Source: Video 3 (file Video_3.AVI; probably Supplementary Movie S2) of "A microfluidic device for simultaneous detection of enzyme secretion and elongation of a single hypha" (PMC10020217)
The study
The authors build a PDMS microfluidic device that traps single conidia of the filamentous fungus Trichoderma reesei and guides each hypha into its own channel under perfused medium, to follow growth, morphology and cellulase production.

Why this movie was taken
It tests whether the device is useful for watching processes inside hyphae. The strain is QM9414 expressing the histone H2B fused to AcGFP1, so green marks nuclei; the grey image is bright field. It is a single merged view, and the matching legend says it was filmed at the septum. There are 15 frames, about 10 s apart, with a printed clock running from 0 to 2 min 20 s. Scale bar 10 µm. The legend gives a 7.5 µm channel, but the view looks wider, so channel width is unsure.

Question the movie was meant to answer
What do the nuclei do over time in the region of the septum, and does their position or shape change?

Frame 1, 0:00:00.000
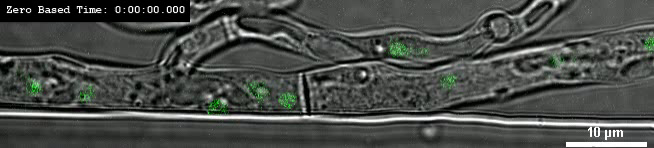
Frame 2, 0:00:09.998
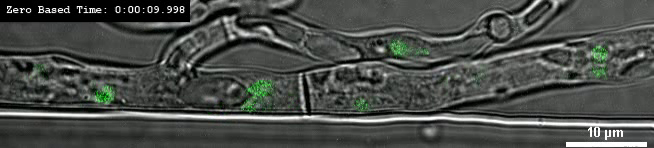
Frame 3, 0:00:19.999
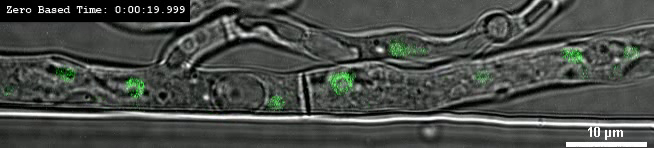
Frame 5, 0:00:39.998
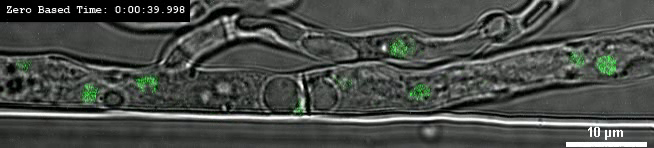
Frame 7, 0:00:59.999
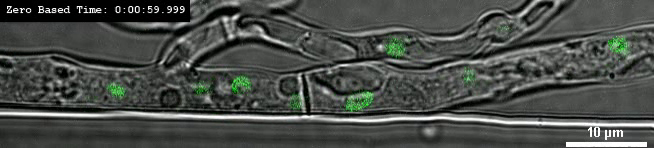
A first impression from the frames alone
The apparent vacuole passage through the septum needs more membrane than a simple dumbbell supplies. Seen: one large vacuole near the septum (about 6.5 µm long at 0:20) is replaced at 0:40 by two facing round vacuoles whose combined volume was estimated as similar. By 0:50 the upstream one is small and the downstream one long. Established: lipid membranes tolerate only a few percent of area stretch. Inference: splitting one near-round body into two equal spheres of the same total volume needs roughly a quarter more surface. Passage therefore requires stored membrane (folds, attached tubules), fusion with other vacuoles, or some volume loss. Otherwise the two bodies were separate from the start. Area, not only pore diameter, is a physical test of the passage claim.

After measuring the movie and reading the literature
Vacuole squeezing through a fungal septum: membrane budget
In one event, a large fluid-filled sac in a fungal hypha appears to squeeze through the tiny hole in a cross-wall and split in two; geometry says this needs about a quarter more membrane or about 29% less contents, but these single-plane images cannot tell which happened.

The tests that would decide this claim, a membrane label, a lumen label and fast 3D imaging, cannot be run on this movie. The evidence is one event in one hypha, and another large vacuole that docked at the same septum for 30 s did not pass.

The sequence itself is real. A vacuole of 6.8 x 4.9 µm reaches the septum at 0:30. At 0:40 two bodies, about 4.6 x 4.8 and 3.4 x 4.5 µm, face each other across it. By 0:50 the upstream body is 2.5 µm and the downstream one 6.7 µm long. No such downstream vacuole is visible beforehand, and no frames are repeated or spliced. At 0:40 the septum's image changes at mid-height, as a neck might look, but vacuole lensing is an alternative. In another movie one nucleus threads a septum.

The paper already depicts the event: Supplementary Fig. S3G outlines the vacuole as an hourglass across the septum, so this file is Movie S3. Its stated point is that a vacuole impedes a nucleus. I found no area or volume analysis in the passages read.

The first reader's geometry is correct. A 39:61 split needs 25% more surface at constant volume, or loses 29% of the volume at constant surface. The measurement does not decide between them. From 0:30 to 0:40 area changes by 1.22 (1.02-1.41) and volume by 0.98 (0.75-1.22) when outlines are refitted from shifted starts. The unsplit control, 0:20 to 0:30, gives area 1.20 (0.99-1.43) and volume 1.33 (0.97-1.75), as large as the effect. From 0:30 to 0:50 area is 0.91 and volume 0.65; to 1:10, 1.07 and 0.84. These need no new membrane. Depth is unknown throughout.

I infer that one vacuole probably passed and divided (about 80%). Volume loss, stored membrane and fusion remain untested, and measurement error may explain every excess beyond geometry. Because water loss can pay the cost, area is also a weak test of whether passage occurred.

The principle is known. Vesicle theory says passage through a small pore is suppressed when area cannot enclose the half-translocated volume (PMC11897550). Yeast vacuoles under hypertonic stress lose volume at constant surface before fragmenting (PMC3562189). T. reesei pores are about 225 nm, and vacuoles are cited as able to cross septa (PMC12069525). What is left as new is applying that budget to one hyphal vacuole, inconclusively, after a limited search.

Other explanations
1. Extra membrane from folds, tubules or fusion. For: frame 4 to 5 area 1.22-1.28; structures inside the vacuole in frames 3, 6, 7. Against: lower bound 1.02; unsplit control varies as much; no reservoir or fusion seen; area gone again at frame 6. About 20%.
2. Volume loss at fixed area. For: frame 4 to 6 and 4 to 8 ratios. Against: frame 5 volume 0.98 (0.75-1.22) does not reach the required 0.71. About 30% as main payment.
3. Measurement only: depth unknown, flattening by wall and nucleus, edge shifts. For: control frames 3 to 4; totals scatter 57-89 µm³. It cannot remove the geometric requirement. About 30% that it explains everything measured beyond the geometry.
4. Two separate vacuoles. For: 10 s gaps, no lumen label, a later vacuole docks without passing. Against: no downstream vacuole beforehand, reciprocal size change. About 20%.
5. Splice, drift or repeat: excluded.

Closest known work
Nearest, PMC11897550 (opened, passages): vesicle translocation theory. Same: at fixed area and volume, passage through a small pore is suppressed because the area cannot enclose the half-translocated volume. Differs: simulation, adhesion-driven, parasite context.
PMC12069525 (opened, passages): T. reesei septal pores 225 ± 29 nm in QM6a; cites that vacuoles and nuclei can cross septa. No area or volume analysis in passages read.
PMC3562189 (opened, passages): yeast vacuoles under hypertonic stress lose volume at constant surface, then fragment. Same area-volume logic; no pore.
PMC2694278 (opened, passages): streaming of large organelles such as nuclei through Neurospora septa.
PMC2695808 (not opened; search result only): Schizophyllum septa let cytoplasm and organelles stream.
Left as new: only the application of the area budget to one hyphal vacuole at a septum, with an inconclusive measurement.

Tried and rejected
A first tracing run had misplaced seeds from a display-scaling error; discarded and replaced by a check. Refitting from 60 shifted outlines per body widened the error, so the call-20 intervals were too narrow for claiming extra area. Frame repeats, splices and drift: none. Neck at the pore: suggestive mid-septum change only, below resolution. Using the stable upstream remnant as proof of pinching was dropped: it enlarges in frame 9 and is unclear in frame 11. Repeat in other movies: no large vacuole at a septum.

